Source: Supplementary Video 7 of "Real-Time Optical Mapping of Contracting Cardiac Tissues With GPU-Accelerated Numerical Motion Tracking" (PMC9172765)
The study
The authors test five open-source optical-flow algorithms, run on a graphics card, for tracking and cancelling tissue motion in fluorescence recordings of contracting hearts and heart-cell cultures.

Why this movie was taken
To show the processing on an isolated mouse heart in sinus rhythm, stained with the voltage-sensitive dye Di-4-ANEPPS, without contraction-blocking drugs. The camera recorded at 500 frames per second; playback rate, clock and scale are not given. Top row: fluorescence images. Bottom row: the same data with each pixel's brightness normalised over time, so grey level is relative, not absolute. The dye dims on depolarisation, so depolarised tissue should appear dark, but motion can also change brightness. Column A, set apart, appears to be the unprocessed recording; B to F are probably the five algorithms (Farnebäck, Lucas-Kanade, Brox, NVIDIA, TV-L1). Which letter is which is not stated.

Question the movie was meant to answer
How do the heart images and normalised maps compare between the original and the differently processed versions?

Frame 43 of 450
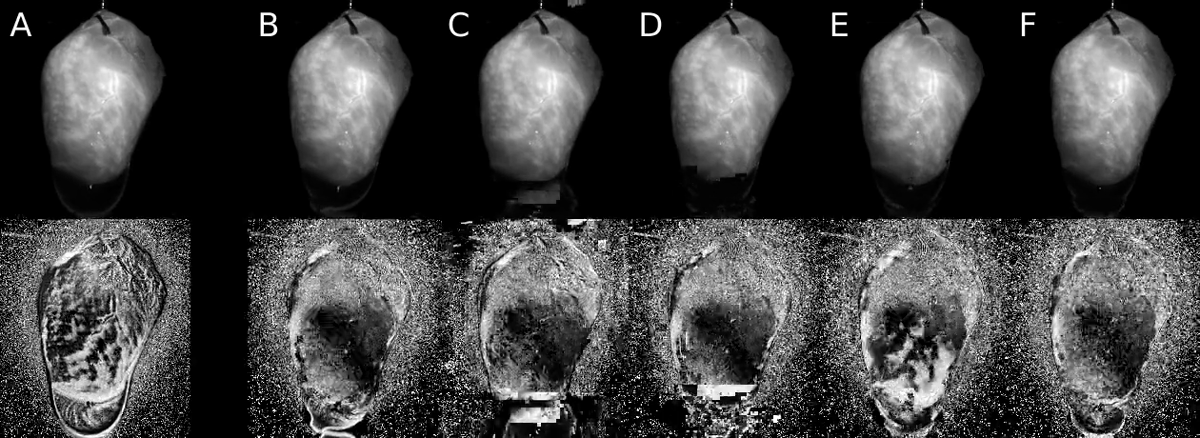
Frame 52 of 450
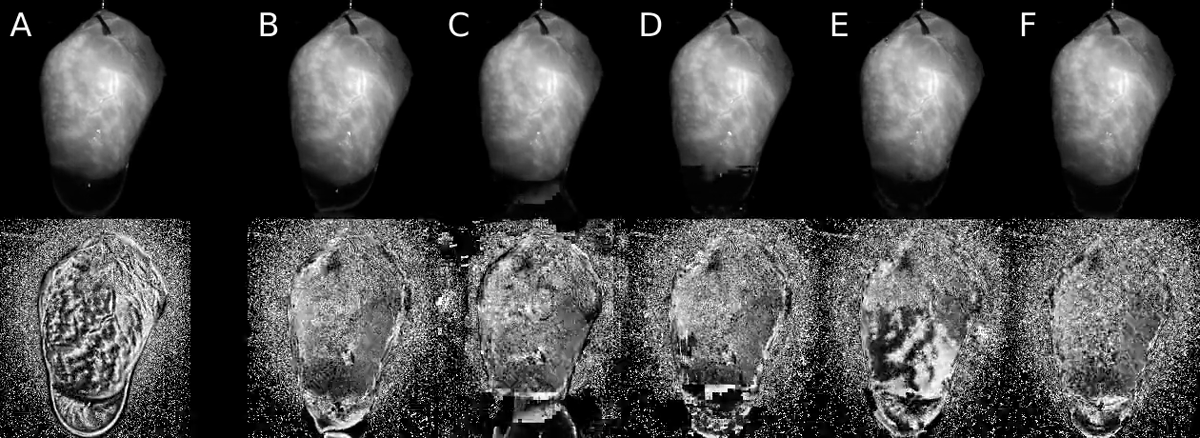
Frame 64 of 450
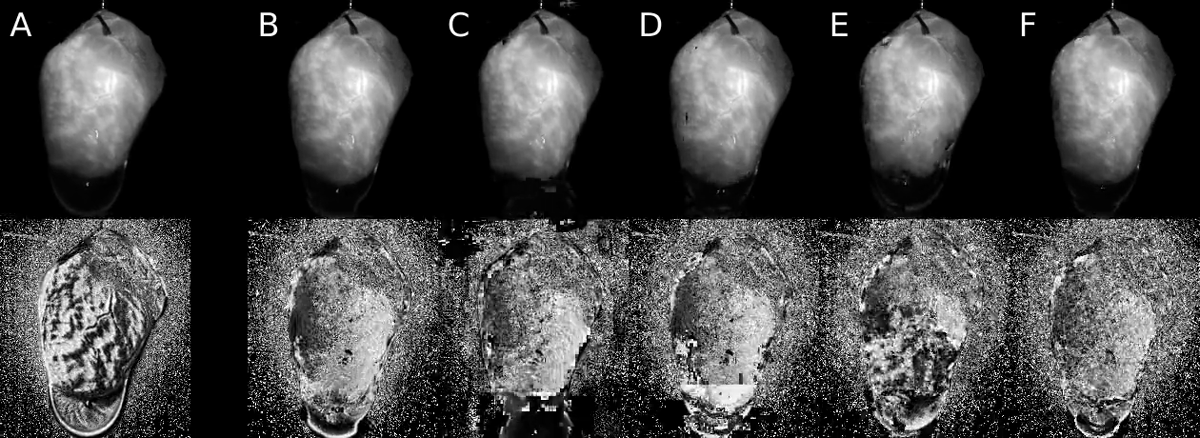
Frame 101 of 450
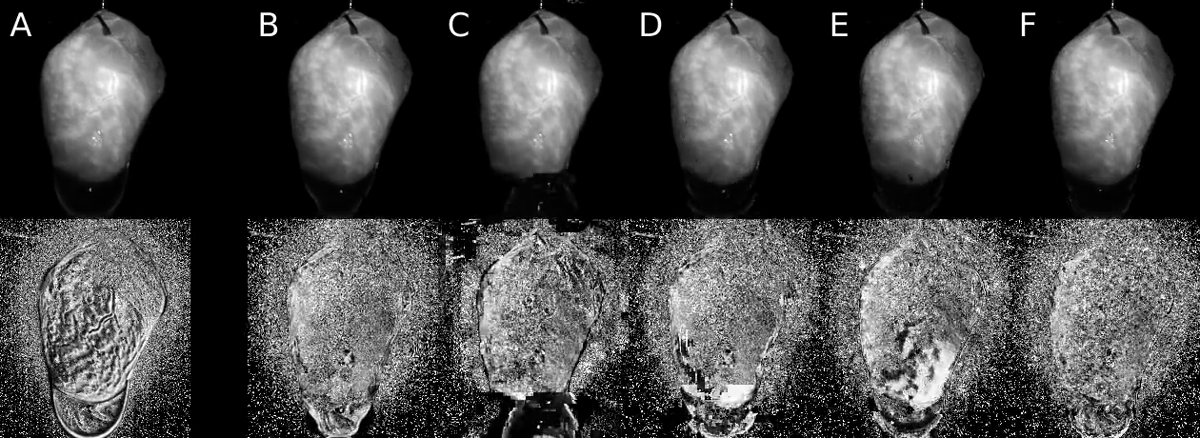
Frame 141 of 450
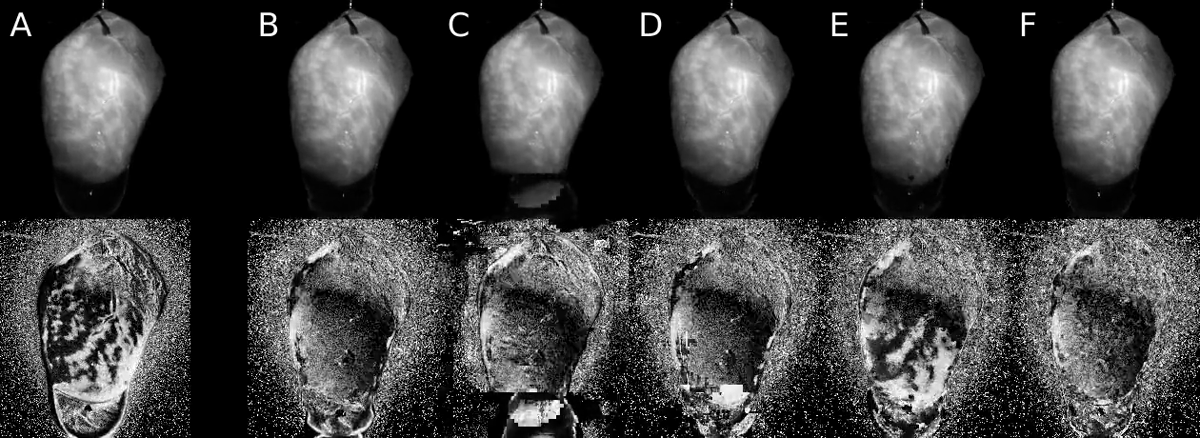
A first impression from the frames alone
The base fires twice for every ventricular beat, at a rate high for plain sinus rhythm. The notes place ten basal darkenings at frames 7, 55, 104, 153, 201, 249, 298, 346, 395 and 444, each 48 to 49 frames apart. Five ventricular upstrokes fall about 97 frames apart. If every camera frame is shown, these are near 618 and 309 per minute. The background says sinus rhythm, yet about 618 per minute is fast for an unstimulated isolated mouse heart. Likely readings are fast sinus rhythm with 2:1 atrioventricular block, or an atrial tachycardia with 2:1 conduction. A retrograde echo after each ventricular beat is less likely, because it would have to land exactly midway by chance and travel in the same direction as the forward event.

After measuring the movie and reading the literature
Mouse atria beat twice per ventricular beat
In one mouse heart recording labelled sinus rhythm, a patch at the base, probably atrium, fires 10 times while the ventricles fire 5 times, at about 309 and 154 per minute rather than the suspected 618 and 309, a pattern that fits a conduction block already known in mouse hearts loaded with this dye.

In a healthy heart each atrial beat is passed to the ventricles after a short pause. In this one mouse heart it seems that only every second beat gets through. No electrogram, pacing or pre-dye recording exists to prove it, and the movie holds only five ventricular beats.

What is seen: a small patch near the suspension point darkens briefly 10 times while the ventricular wave passes 5 times. A template built only from the five quiet-phase events also finds the other five. In the unprocessed column it finds 10 of 10 and nothing else; B, D, E and F give 10 of 10, with one ventricular false peak in B; C gives 9 of 10. Video 4, probably the same recording, gives 5 of 5, so it is not an independent repeat. Spacing is 48.2 to 48.8 displayed frames, against about 97.3 for the ventricles. The base hardly moves at these times. Unnormalised brightness was too coarse to confirm the events reliably.

The first reader's rates were twice too high. Figure 7E puts ventricular beats about 0.389 s apart, and the movie puts them 97.26 frames apart. The two agree if each displayed frame is 4 ms, meaning that every second camera frame was kept. Figure 7D and Video 4 fit. The patch then fires at about 309 per minute and the ventricles at about 154. The first is ordinary for an isolated mouse heart (267 +/- 67 in one series), so no tachycardia is needed.

What is inferred: five of five odd events precede a ventricular beat by about 148 ms, three times a published delay of 47 ms. Even events fall about 45 ms after the ventricular upstroke and get no reply. This fits sinus rhythm with 2:1 atrioventricular block. A backward echo remains the main rival: even events are darkest slightly lower and drift differently. But the echo would have to land midway to within a millisecond. That the patch is atrium rests on place and timing. The cause is untested.

The paper calls this sinus rhythm, plots two ventricular sites (Fig. 7) and shows one still (Fig. 3E); text searches found no mention of atria or block. The pattern is known: block occurred in 6 of 9 mouse hearts loaded with this dye, most commonly 2:1 or 3:1. What is left is a caution about one published recording: its ventricular rate is probably not its sinus rate.

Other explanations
Retrograde or AV-nodal echo: about 8%. For: even events follow the ventricular beat by a fixed 45 ms, forward delay is long, and even events drift right in 5 of 5 against 1 of 5 odd. Against: the echo would have to fall midway by chance (194.0 against 194.6 ms, my arithmetic), and the pattern correlates 0.69 to 0.87 with the odd one.
Complete block with an escape rhythm near half the atrial rate: about 3%. For: only 5 beats, and the odd delay is not perfectly constant (36.7 to 37.8 frames). Against: it stays within about 5 ms over four cycles.
Blocked atrial bigeminy: about 2%. Against: needs coupling of exactly one half.
Motion or normalisation artefact: about 2%. For: even events fall in ventricular contraction; unnormalised brightness does not show the events reliably in Video 7. Against: base is still at odd events; pattern is in column A without processing. In Video 4, dips beyond 2 SD appear in unnormalised brightness at 2 of 5 expected times in the compensated and 2 of 5 different times in the original, which is weak support. Normalisation does explain slow steps about 20 frames either side of a ventricular beat.
Atrial tachycardia or fast sinus rhythm at 618/min: under 2%; contradicted by the time base unless the paper's own axis is wrong.

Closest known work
Nearest: PMC7322535 (opened). Isolated mouse hearts with di-4-ANEPPS: AV block in 6 of 9, most commonly second degree (2:1 or 3:1), against 1 of 8 with FluoVolt. Same species, dye and apparent rhythm; it used ECG and contraction blockers and no atrial map. What is left as new: only that this recording, labelled sinus rhythm and made without blockers, shows the pattern optically.
PMC10663365 (opened): ex vivo mouse hearts, 267 +/- 67 bpm, PR 47.1 +/- 10.1 ms; 2 of 15 with sustained first- and second-degree block; gives a normal rate and shows block without a dye step.
PMC8222999 (opened): rabbit; transient PQ prolongation with the dye; cites AV block in stained hearts.
PMC6117584 (opened): optical control of the ventricle from mapped atrial activity after AV block; only abstract passages returned.
PMC6224482 (opened): earlier tracking paper, mentions mouse hearts only in passing.

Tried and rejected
First Video 4 template test used a window about 38 px too low and found only ventricular beats (expected events at most 3.3 SD tracked, 4.8 SD untracked); after fixing the row offset it found 5 of 5. Raw brightness boxes in a check were misplaced by 18 rows; redone in a check, still inconclusive. Dip detection in one box missed many even events and gave one unexplained Video 4 dip at 517 (4.2 SD). A 12-pixel block scan mostly found normalisation steps. Rabbit control uninformative. One script ran out of memory.

